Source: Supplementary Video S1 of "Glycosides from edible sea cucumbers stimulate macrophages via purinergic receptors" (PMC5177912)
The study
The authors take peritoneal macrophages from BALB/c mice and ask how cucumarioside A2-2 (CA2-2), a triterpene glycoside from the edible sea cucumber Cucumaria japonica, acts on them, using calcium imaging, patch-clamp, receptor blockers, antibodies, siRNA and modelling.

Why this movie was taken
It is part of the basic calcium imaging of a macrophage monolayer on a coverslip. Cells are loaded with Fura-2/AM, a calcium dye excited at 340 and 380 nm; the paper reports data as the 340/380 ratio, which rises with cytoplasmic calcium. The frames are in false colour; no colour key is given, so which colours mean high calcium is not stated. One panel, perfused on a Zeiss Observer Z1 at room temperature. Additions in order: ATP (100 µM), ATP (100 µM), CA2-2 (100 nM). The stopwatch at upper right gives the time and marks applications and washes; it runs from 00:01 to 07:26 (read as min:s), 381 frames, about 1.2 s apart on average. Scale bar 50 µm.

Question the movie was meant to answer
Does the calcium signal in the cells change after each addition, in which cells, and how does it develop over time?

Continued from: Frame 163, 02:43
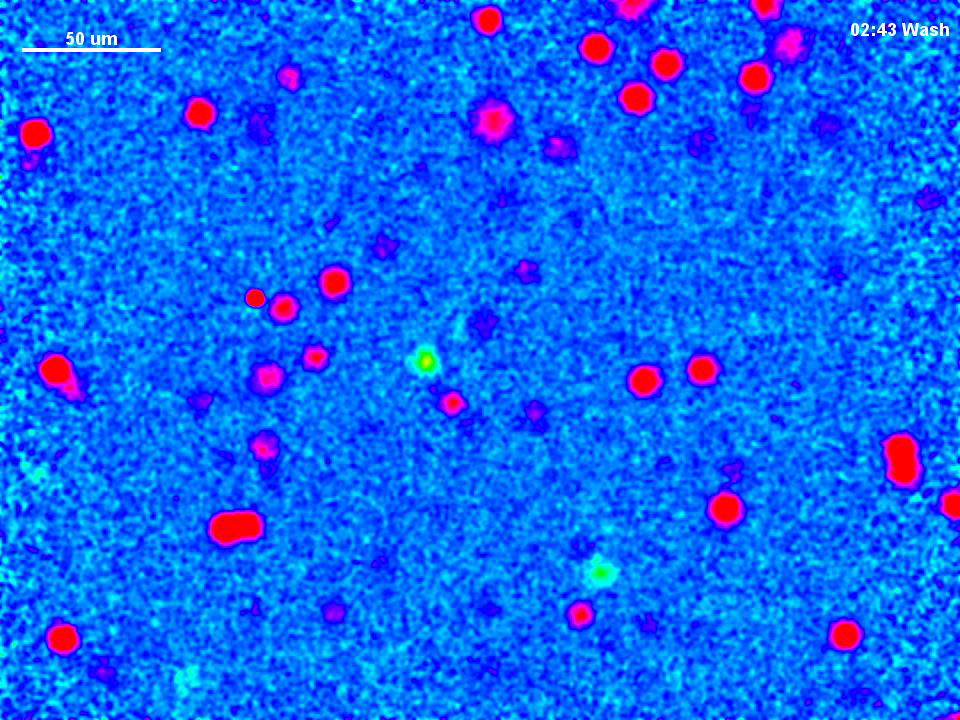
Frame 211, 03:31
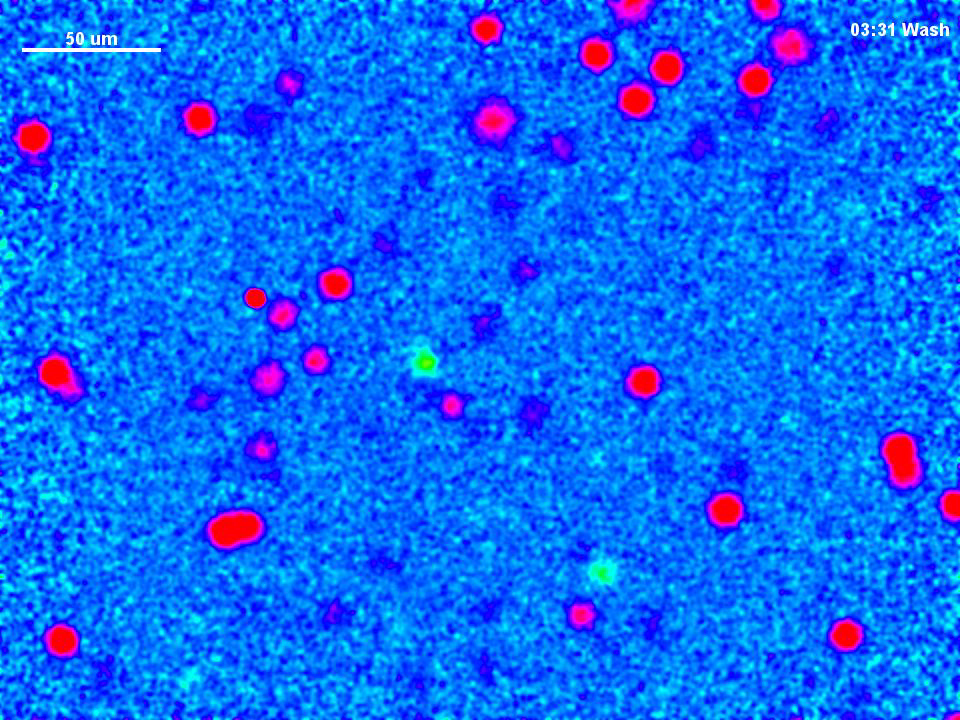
The macrophages stay mostly quiet after the second ATP dose, with pumps again balancing calcium leak. The faint raised patches near the left and upper-right edges fade, the low-side cells hold roughly steady, and the central cell stays high.

The clearer event is mechanical. At 03:03 the right-hand member of the two separate round cells right of centre disappears between one frame and the next while its neighbour stays put. The perfusion probably swept it away rather than a calcium rise hiding it. One or two seconds later the lower-field responder, about 80 µm off, brightens again, peaks at about 03:05 and sinks back over some ten to fifteen seconds. A rise that decays in place looks like a real calcium transient. A flow jolt, a trace of ATP or spontaneous activity could cause it; the other ATP-sensitive cells do not follow, so nothing reached the whole field at an effective dose. Two weaker round cells, one of them its neighbour, also fade slightly around then, which fits a jolt.

Several other round cells creep a few micrometres, mainly near the top, and the lower-left pair tilts. Many round cells are therefore loosely attached, which favours poorly adherent macrophages or another peritoneal type. The fluctuating cell beside the small one also shifts as it strengthens and weakens, so loose attachment and focus now rival my earlier suggestion of a spontaneous calcium rise.

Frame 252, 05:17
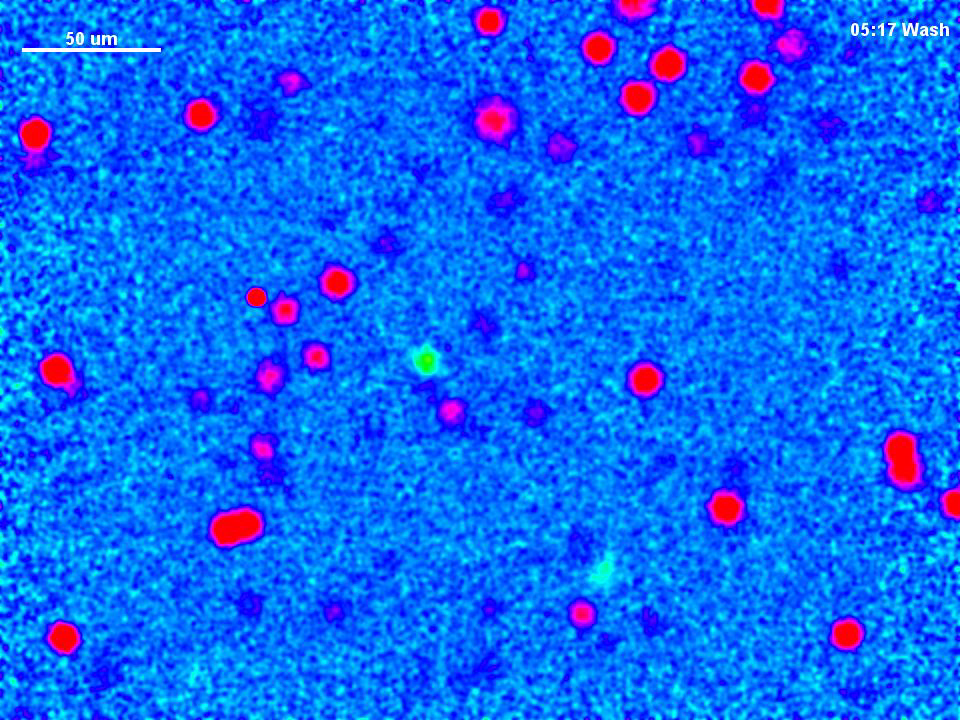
The macrophages remain at rest through this long wash, with no field-wide calcium rise before CA2-2. Pumps are still removing the last ATP load: the lower-field responder gradually loses its core and is only faintly raised by 05:17, about three minutes after the second dose. A new low-side cell in the lower left becomes visible from about 04:19, probably a recovering macrophage passing below background. The central cell stays high, so its raised calcium is not left over from ATP.

The cell beside the small, strongly displayed cell fades close to background by 03:49, stays weak at 04:19, then recovers by 04:54 and strengthens further. It does this in nearly the same place while its neighbours hold steady. This repeated, reversible swing partly revives the idea of spontaneous calcium activity, though a loosely tethered cell moving through focus remains possible. One upper-right cell weakens slowly, with the same ambiguity. Several top round cells creep slightly further, but no more are lost.

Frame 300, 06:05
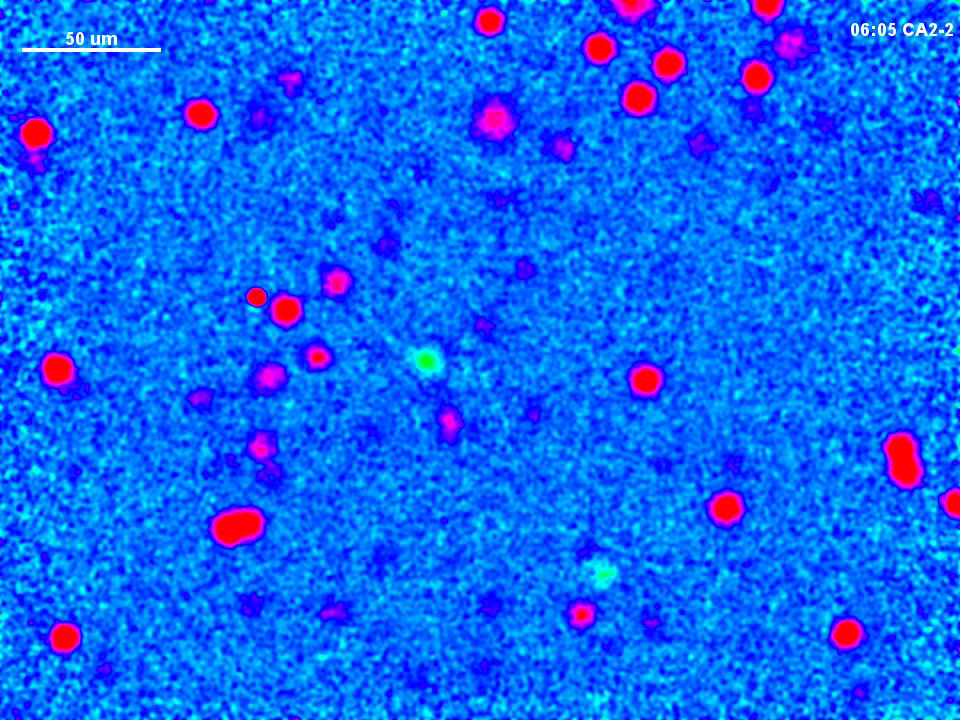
The macrophages have not yet mounted a common calcium response to CA2-2. Its mark appears at 05:54, yet at 06:05 the faint ATP-sensitive cells remain mostly on the low side and the lower-field responder stays only slightly raised. ATP acted across the field within seconds, so CA2-2 either works more slowly or has not reached an effective level. A glycoside at 100 nM may need time to accumulate at the membrane, but delivery lag could look the same.

Individual cells do change. One faint ATP-sensitive cell toward the right edge crosses to the high side at about 06:00, six seconds after the mark, then settles back near background but not to its earlier level; it may be the first responder, though one cell could rise by chance. The large round cell near the top also starts to weaken by 06:05. The fluctuating cell beside the small, strongly displayed one is strong again by about 05:41. Its larger neighbour to the upper right begins to weaken, the direction of rising calcium, at about 05:47–05:49, a few seconds before the mark, so CA2-2 did not start that drift, though it continues after the mark. Because the two do not change together, a shared focus shift is unlikely. The small cell touching the left-edge round cell halfway up the field fades toward background by 06:05, but it flickered earlier, making it a weak candidate for a first response.

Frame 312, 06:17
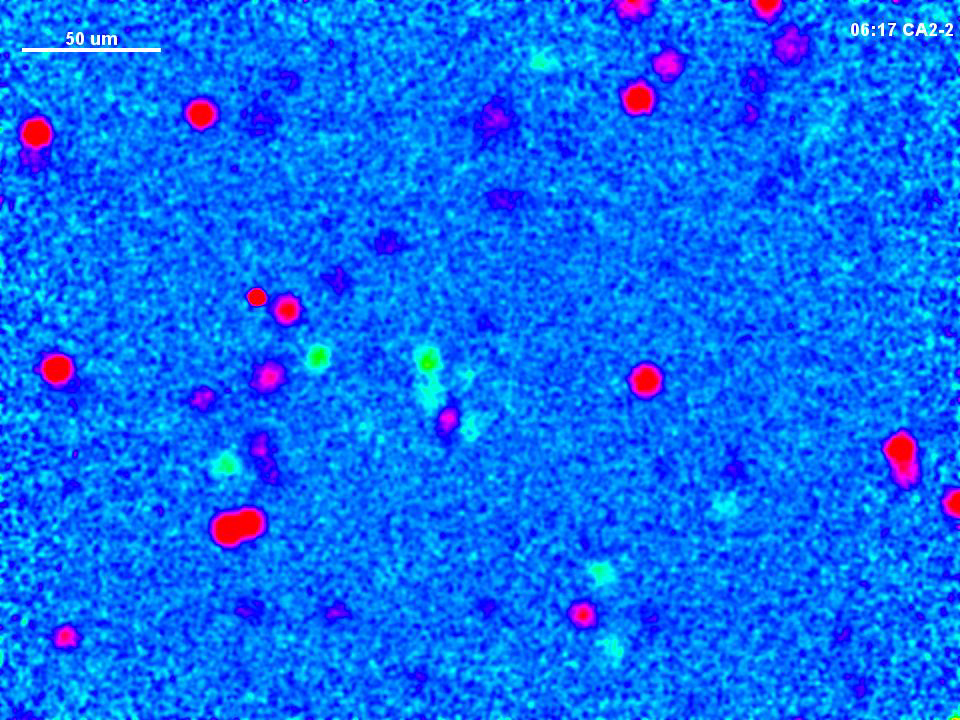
CA2-2 now raises calcium cell by cell, mostly beginning 10 to 20 seconds after its mark, and it recruits round cells that ATP left unchanged. The lower-right round cell weakens at 06:07, merges with background by 06:09 and is faintly high-side from 06:11. A smaller one in the left-centre cluster flips within about two seconds and stays high. Each switch is quick but the cells are staggered, so each probably crosses its own threshold, perhaps as glycoside accumulates in its membrane. Channel gating or membrane leak could admit the calcium.

These switches in place show that some round cells are alive with intact dye, so my "dead" suggestion looks wrong for them. The flipped cell was not fully pinned at the display limit during ATP, so at least there the lack of an ATP response looks real. Three others, two near the top and one at lower right, have only vanished into background, where calcium crossing, dye loss or detachment look alike. Several more are weakening, while the two left-edge cells and lower-left pair hold.

The faint ATP-sensitive macrophages are joining too: about 15 of 49 have risen by 06:17, including one above the lower-left pair and some around the central cell. Their rises are small and spread over more than ten seconds, unlike ATP's shared surge. The lower-field responder barely changes, so ATP sensitivity does not predict the order.

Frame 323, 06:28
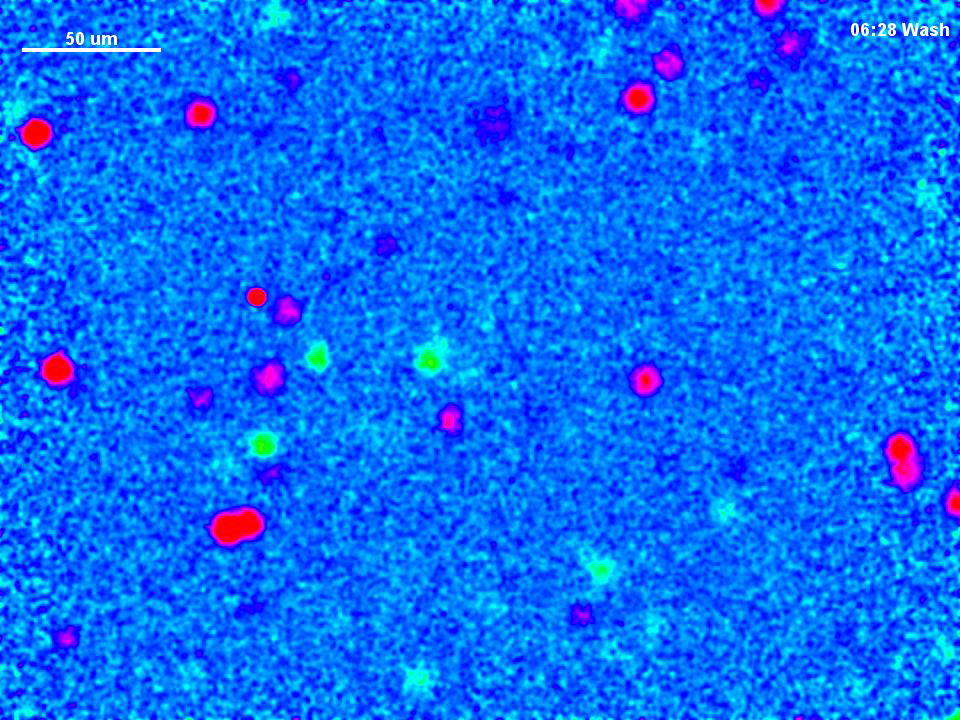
CA2-2 is now drawing most faint, ATP-sensitive macrophages into the response one at a time, still without a synchronous surge. By 06:28 about 34 of 49 have risen, typically by about half their ATP excursion and for about 14 seconds. Because turns overlap, the average crests only near 06:25, about half a minute after the mark, then begins to fall as the wash, marked from 06:24, takes hold. Some early risers had already sunk back, so part of the fall is self-limiting.

Above the lower-left pair, the left-centre cell that spiked with the first ATP dose crosses background by 06:19 and reaches the high-calcium extreme by 06:20–06:21. It falls from 06:22 to a moderate level by about 06:25, then starts to climb again. A spike on a raised floor fits store release or a burst of entry with continuing influx that pumps only partly offset; CA2-2's route cannot be told from this. The small cell beneath the upper left-edge round cell crosses by about 06:22, then slips back. The cell touching the other left-edge round cell stays faded, supporting its earlier fading as the start of a rise.

Many round cells weaken, and this continues after wash, while the flipped cell in the left-centre cluster stays high. Glycoside retained in membranes could explain both, though delayed washout or, in the weakening cells, dye leakage could contribute. The two left-edge round cells and lower-left pair still hold.

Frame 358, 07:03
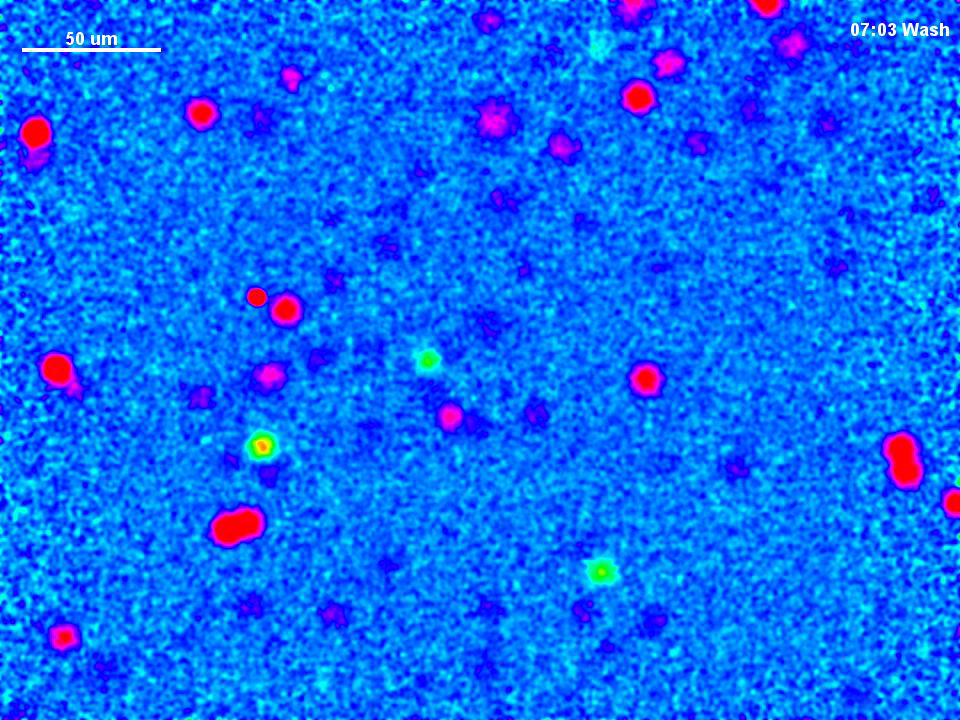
The macrophages are mostly reversing the CA2-2 calcium rise, as pumps again outpace entry or release. Faint cells recover first: most are back on the low side by about 06:36 and nearly all by 06:45. Round cells lag: the upper-left one keeps weakening until about 06:34, then regains its low-calcium signal, as do the cell beside the small, strongly displayed one and the right-hand pair's lower partner. The cell beneath the upper left-edge round cell also re-emerges. This reversibility argues against my earlier suggestion of dye leakage in these cells, and against lasting membrane rupture.

Some cells recover late or not at all. The flipped left-centre cell stays high until about 06:51, then returns only to the faint low side, so its recovery, or its dye content, may be incomplete. The lower-field responder does not recover but climbs slowly through the wash, so calcium gain there still exceeds removal. The cell above the lower-left pair surges repeatedly: after its first peak at 06:20–06:21 it peaks near 06:36, 06:49 and 07:03, about every 14 seconds, with troughs near 06:27, 06:43 and 06:57. Its touching neighbour stays flat, so this is not focus or a field-wide change. That suggests calcium oscillation on a raised floor, probably store release and refilling or intermittent entry.

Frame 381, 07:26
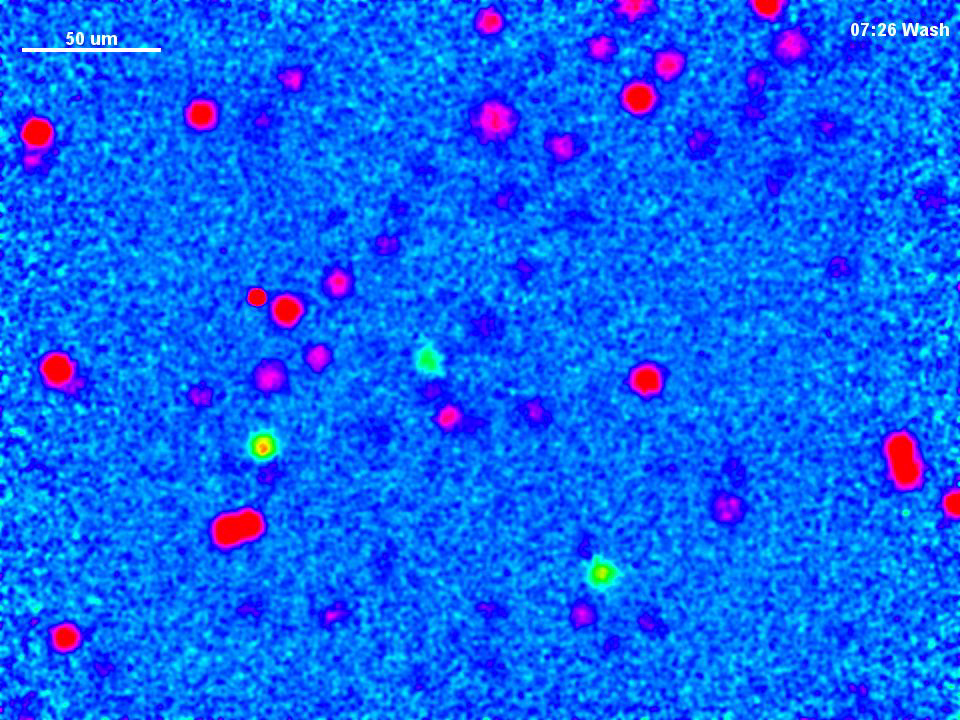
The macrophages are still restoring resting calcium about a minute after the CA2-2 wash was marked. A round cell near the top, still on the high side at 07:07, merges with background around 07:11–07:18 and is clearly low-side by 07:26. Two cells in the left-centre cluster and one at lower right also regain low-side signal in place. They have therefore kept their dye, so my doubt about the flipped left-centre cell's dye content now looks misplaced.

Recovery is not universal. The cell above the lower-left pair dips at about 07:06–07:11, then climbs to another peak near 07:20 and is still high at the end, supporting oscillation on a raised floor, now less regular. The lower-field responder keeps climbing to a peak near 07:15, then eases slightly, still well above its level before CA2-2. Retained glycoside could sustain this influx or release. A faint cell right of centre rises briefly, peaking around 07:14; it is the cell that rose just before the first ATP mark, so spontaneous activity is at least as likely there.

Here, ATP gives a fast, shared transient. The response after CA2-2 is slower, staggered and mostly reversible; it involves most of the ATP-sensitive faint cells, at about half the size, and also round cells ATP left visibly unchanged.

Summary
Macrophages keep cytosolic calcium low by pumping it out and into stores; receptors or channels raise it briefly. Until 01:01 most cells were steady. Within about three seconds of ATP, dozens of faint resting macrophages rose together, cresting around 01:06–01:07 with large differences in size. After the wash mark at 01:08 the rise fell to about 29% by 01:17 and levelled off by about 01:33 with some 15% left. A second, shorter dose from 02:13 repeated this at about three-quarters of the size, mostly clearing by 02:29; a few cells, including one of the two strongest, barely answered. Most strongly displayed round cells showed no change with ATP. After CA2-2, marked from 05:54, there was no common response at 06:05. From about 06:07 round cells moved toward or across the high-calcium side, and faint cells followed one at a time until about 37 of 49 had risen. The average crested near 06:25, just after the wash mark at 06:24. Faint cells recovered by about 06:45, round cells mostly later. A few cells stayed raised or oscillated. The sources of calcium remain unresolved.

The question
The movie answers clearly for ATP and partly for CA2-2. ATP raises calcium in most faint cells within seconds, largely reversibly and twice (01:02–01:33; 02:13–02:29), while most large round cells appear unchanged. CA2-2 is followed by a slower, staggered rise (mostly 06:05–06:34) in most ATP-sensitive faint cells, at about half their ATP excursion, and in about 14 of 21 measured round cells; others, including two left-edge round cells and the lower-left pair, hold. Most responders recover by 07:26, but not all. None of the 49 faint cells made such a rise in a 40-second window shortly before CA2-2, which supports a drug effect. The answer stays partial because a few round cells fluctuated earlier, one began weakening just before the mark, there is no vehicle control, and the display limit can hide changes. Cells fading into background are ambiguous unless they cross or recover in place.

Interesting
First, some loosely attached round cells respond after CA2-2 but not visibly to ATP. They may lack effective purinergic receptors or be another peritoneal type. For most, display limits could hide an ATP rise, but two smaller ones were largely within the display range, did not move with ATP and rose strongly after CA2-2, so the difference is moderately certain; their identity is a guess. Raw 340 and 380 traces plus F4/80 and CD19 staining would test both.

Second, the left-centre macrophage that jumped late to ATP at 01:05 rose only slightly with the second dose, then spiked after CA2-2 and oscillated about every 14 seconds, peaking near 06:21, 06:36, 06:49 and 07:03, and again near 07:20. It may have an excitable calcium store that fires only past a threshold. The repeated peaks are clear, the mechanism uncertain; calcium-free medium, thapsigargin and IP3-receptor block would separate entry from release.

Third, the lower-field macrophage, the fastest ATP responder, brightened alone for some ten to fifteen seconds at 03:04, one or two seconds after a round cell about 80 µm away was swept off. A flow jolt or spontaneous activity could explain it (low confidence, one event). Repeated flow steps without drug, with and without the ATP-degrading enzyme apyrase, would tell.

